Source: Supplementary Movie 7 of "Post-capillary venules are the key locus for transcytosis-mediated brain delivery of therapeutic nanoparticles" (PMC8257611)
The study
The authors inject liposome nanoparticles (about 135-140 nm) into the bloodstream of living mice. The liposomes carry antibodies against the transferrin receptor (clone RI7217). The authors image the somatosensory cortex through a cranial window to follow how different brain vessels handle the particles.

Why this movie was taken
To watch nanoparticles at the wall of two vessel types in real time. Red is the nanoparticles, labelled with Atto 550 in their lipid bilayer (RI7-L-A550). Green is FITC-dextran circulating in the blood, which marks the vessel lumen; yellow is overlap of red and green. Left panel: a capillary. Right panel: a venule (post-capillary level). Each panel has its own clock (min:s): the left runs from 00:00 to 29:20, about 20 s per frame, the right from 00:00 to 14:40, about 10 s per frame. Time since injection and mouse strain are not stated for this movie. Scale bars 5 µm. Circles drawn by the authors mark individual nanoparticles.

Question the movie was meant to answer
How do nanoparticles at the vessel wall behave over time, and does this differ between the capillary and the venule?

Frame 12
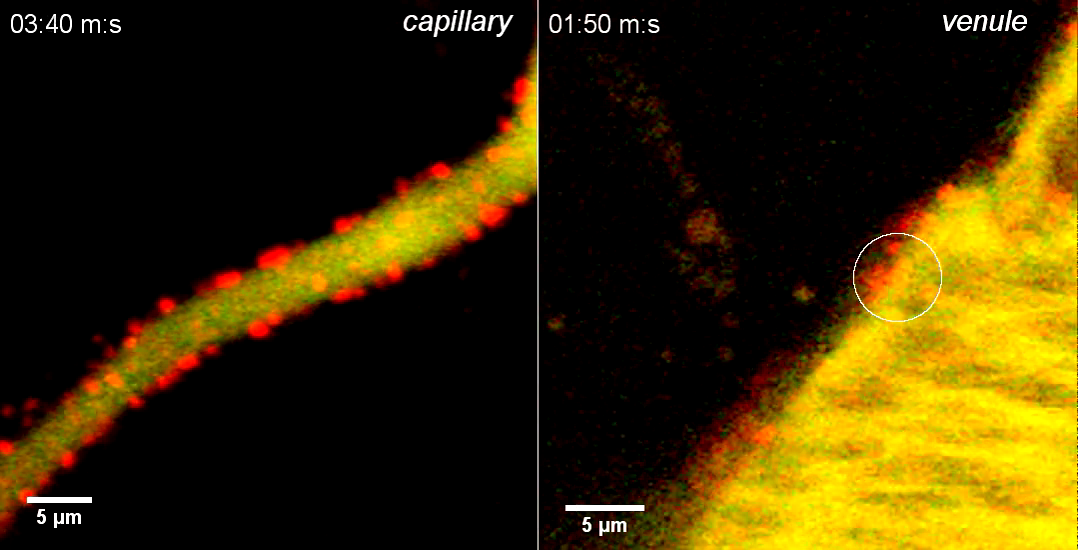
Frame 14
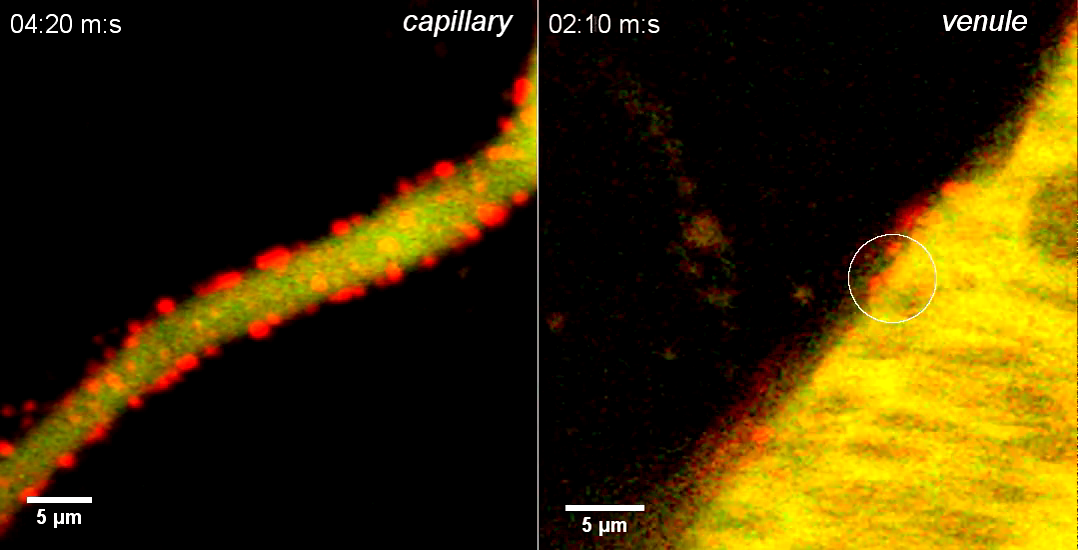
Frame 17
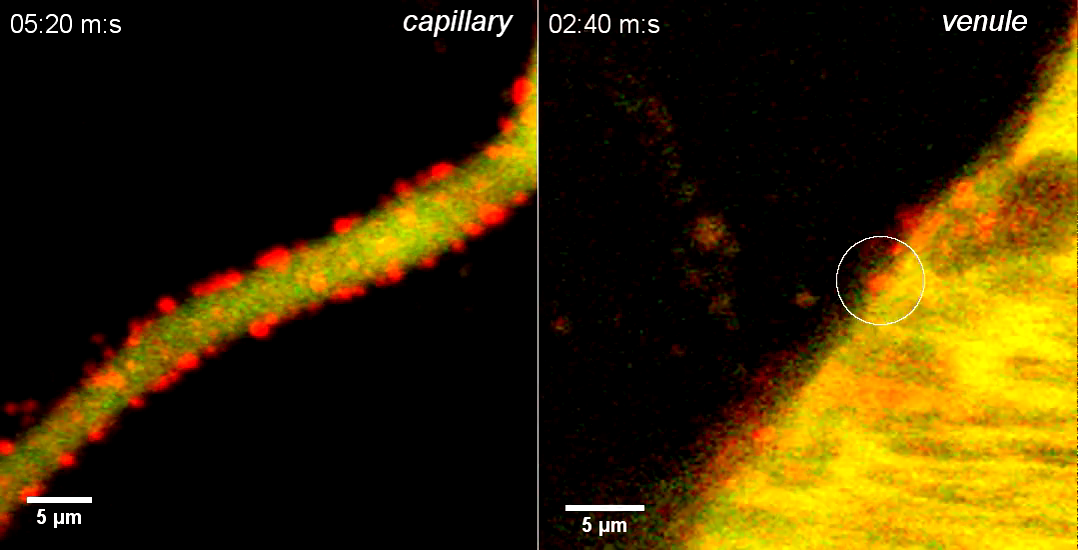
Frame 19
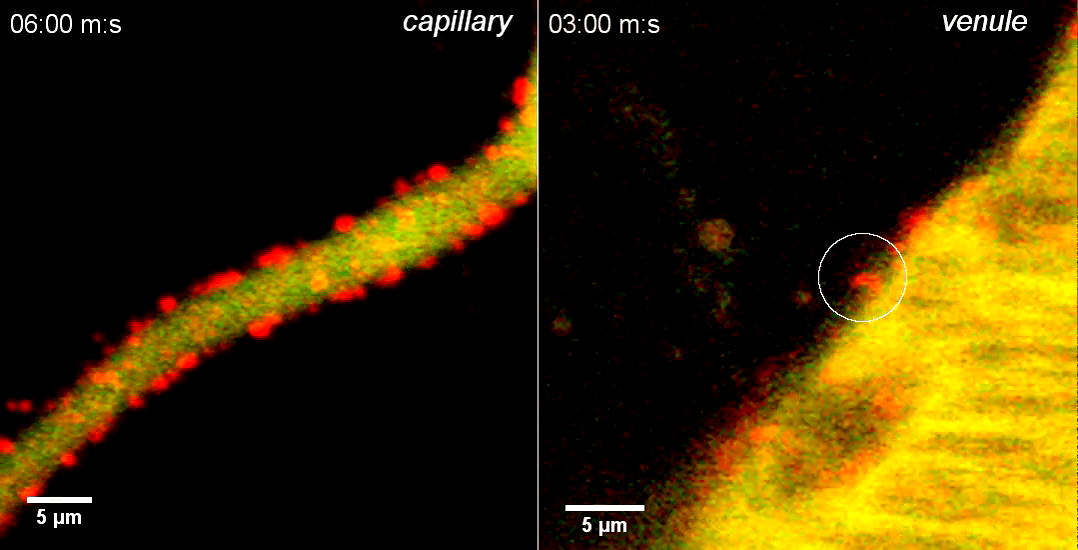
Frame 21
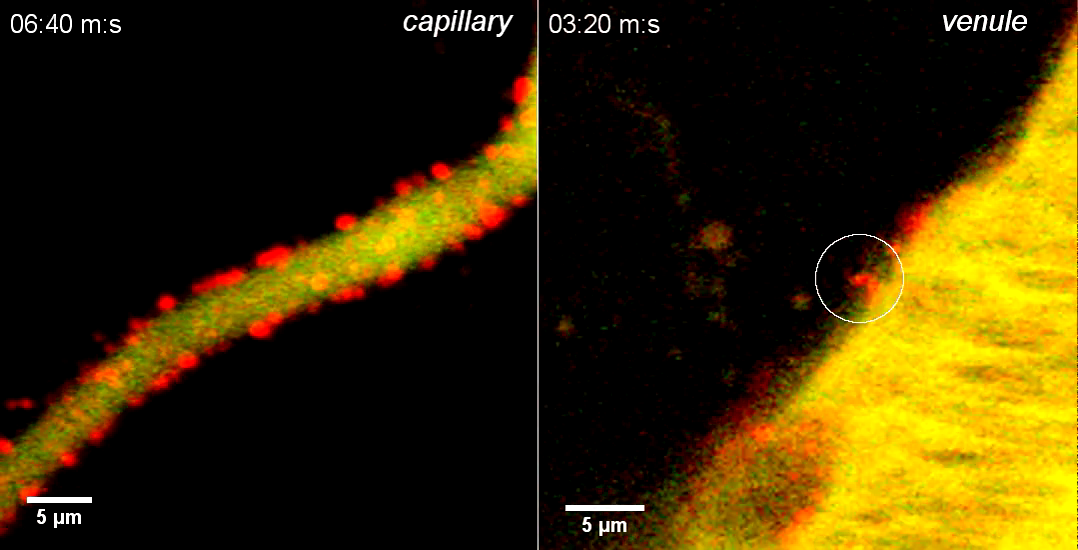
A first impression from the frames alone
First outward step of a wall spot coincides with passage of a slow, liposome-labelled cell. Seen: a rounded dextran-excluding body with Atto 550 specks lies at the wall near the bulge at 02:30-02:50, and a similar body is farther along the wall at 02:50-03:20. The circled spot separates outward at 02:50, within the same few frames. Known: adherent leukocytes signal to and mechanically deform venular endothelium. Inference: a crawling cell might trigger vesicle movement, press the wall and shift its optical edge, or hand over a particle. This is one coincidence. The spot stays outward after the cell has gone, so temporary edge deformation alone does not easily explain it.

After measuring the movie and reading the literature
White cells near particle exit: link not shown
Two white-cell-like bodies were near a brain vein wall when a drug particle appeared just outside it, but this happened for only one of three particle events in one movie, neither cell was seen within about 4 µm of the spot, and chance explains it well enough.

The reader saw a dark, speckled cell near a venule wall as a circled liposome spot moved outward, and asked whether a crawling leukocyte triggered it. The claim needs leukocyte labelling, adhesion block and many passages. None can be run here; what follows is one venule in one movie.

The cells are real, but there are two. Bodies of about 45 µm2, excluding dextran and carrying red specks, are both in view in frames 17-19, one upstream and one downstream. Neither is seen to pass over the site; the nearest boundary is 3.9 µm away in frame 17. That they are leukocytes is inferred from size and from Movie 2.

The outward step is not quite what it seems. At frame 18 a second punctum appears about 0.8-0.9 µm outside the wall spot: outer signal goes from 27 to 167 while the wall signal stays at 162-163. Two spots fit until about frame 29. A particle splitting from a saturated cluster, or one entering the focal plane, would both look like this.

A dent is unlikely: the edge on either side of the site changed by -0.8 and +1.0 pixels against scatter of 1.4, though profiles elsewhere changed by up to -2.4. A landmark did not move. A small focus change is not excluded, since the bulge brightened and a neighbour dimmed at the same frame and one edge profile sharpened.

Timing is weak evidence either way. With leukocyte-sized bodies, 1 of 3 events coincides (shift P 0.24-0.51). Counting patches down to 8 µm2 makes it 2 of 3, with P 0.07, or 0.03 for patches within 5 µm. That goes against my reading. But the added patches at frames 79-80 are streak-like or diffuse, like red-cell shadows, and vanish with a local background that still finds the two bodies. The departure at frames 44-48 has no body under any threshold.

The paper shows leukocytes with particles and, separately, this particle's transcytosis; I found no mention of the cells in this movie. In tumours, neutrophils crossing the wall can be followed by liposomes (PMC10674452), but there the cell crosses at the site.

I judge it coincidence at about 78%, and a leukocyte trigger at about 6%. What remains is small: the circled particle is a doublet for two minutes, so its route from wall to outside is not one continuous track.

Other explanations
1. Leukocyte signals the endothelium and prompts vesicle movement. For: onset within 1-2 frames of closest approach; 2/3 under the loose patch definition. Against: 1/3 with leukocyte-sized bodies, no contact seen at the site, frame 45 event has no body. About 0.06.
2. Mechanical pressing or optical edge shift. For: large bodies lie within 0.2-0.5 µm of the lumen-mask edge elsewhere on the wall; profiles away from the site changed up to -2.4 px. Against: the site edge did not change beyond noise, effect persists. About 0.04.
3. Focus change at onset, cell-caused or not, revealing a spot already outside. For: bulge and neighbour brightness and one edge-width profile changed. Against: the spot stays bright to frame 43, other profiles steady. About 0.09; untestable in one plane.
4. Hand-over of a particle from a leukocyte. Against: nearest body 3.9 µm away on the luminal side. About 0.02.
5. xy drift or splice. Against: landmark fixed, no frame-difference spike. About 0.01.

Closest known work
Nearest opened: PMC10674452. In tumour vessels a neutrophil attaches, crosses, and liposomes follow into a microleakage. Same: leukocyte precedes liposome exit. Differs: the cell crosses at the site; here none is seen to touch or cross it, and these liposomes are receptor-targeted.
PMC8257611 (opened, source): leukocytes with particles and venular transcytosis reported separately.
PMC9608573 (opened): review; mechanism of venular release called unsettled; no leukocyte trigger in the passages returned.
PMC4737874 (abstract only): diapedesis without plasma leakage.
PMC9128835 (abstract only): CD45.2 label for cortical two-photon imaging.
Left as new: only one untested coincidence, and the detail that the circled spot is a doublet for about two minutes.

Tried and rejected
Whole-patch drift registration hit its search limit with weak correlation and was dropped; first landmark boxes mixed circle and vessel edge; a near-wall speck was used instead. A leukocyte dent at the site: none above noise. My first count mixed body sizes: frames 8-12 included bodies of 9-21 µm2, cut by the image border, while 79-80 patches of 10-14 µm2 were left out. I repeated it at fixed thresholds and by shape and local background. A check output was cut at frame 45. Frames 12-13 fits are affected by the drawn circle.

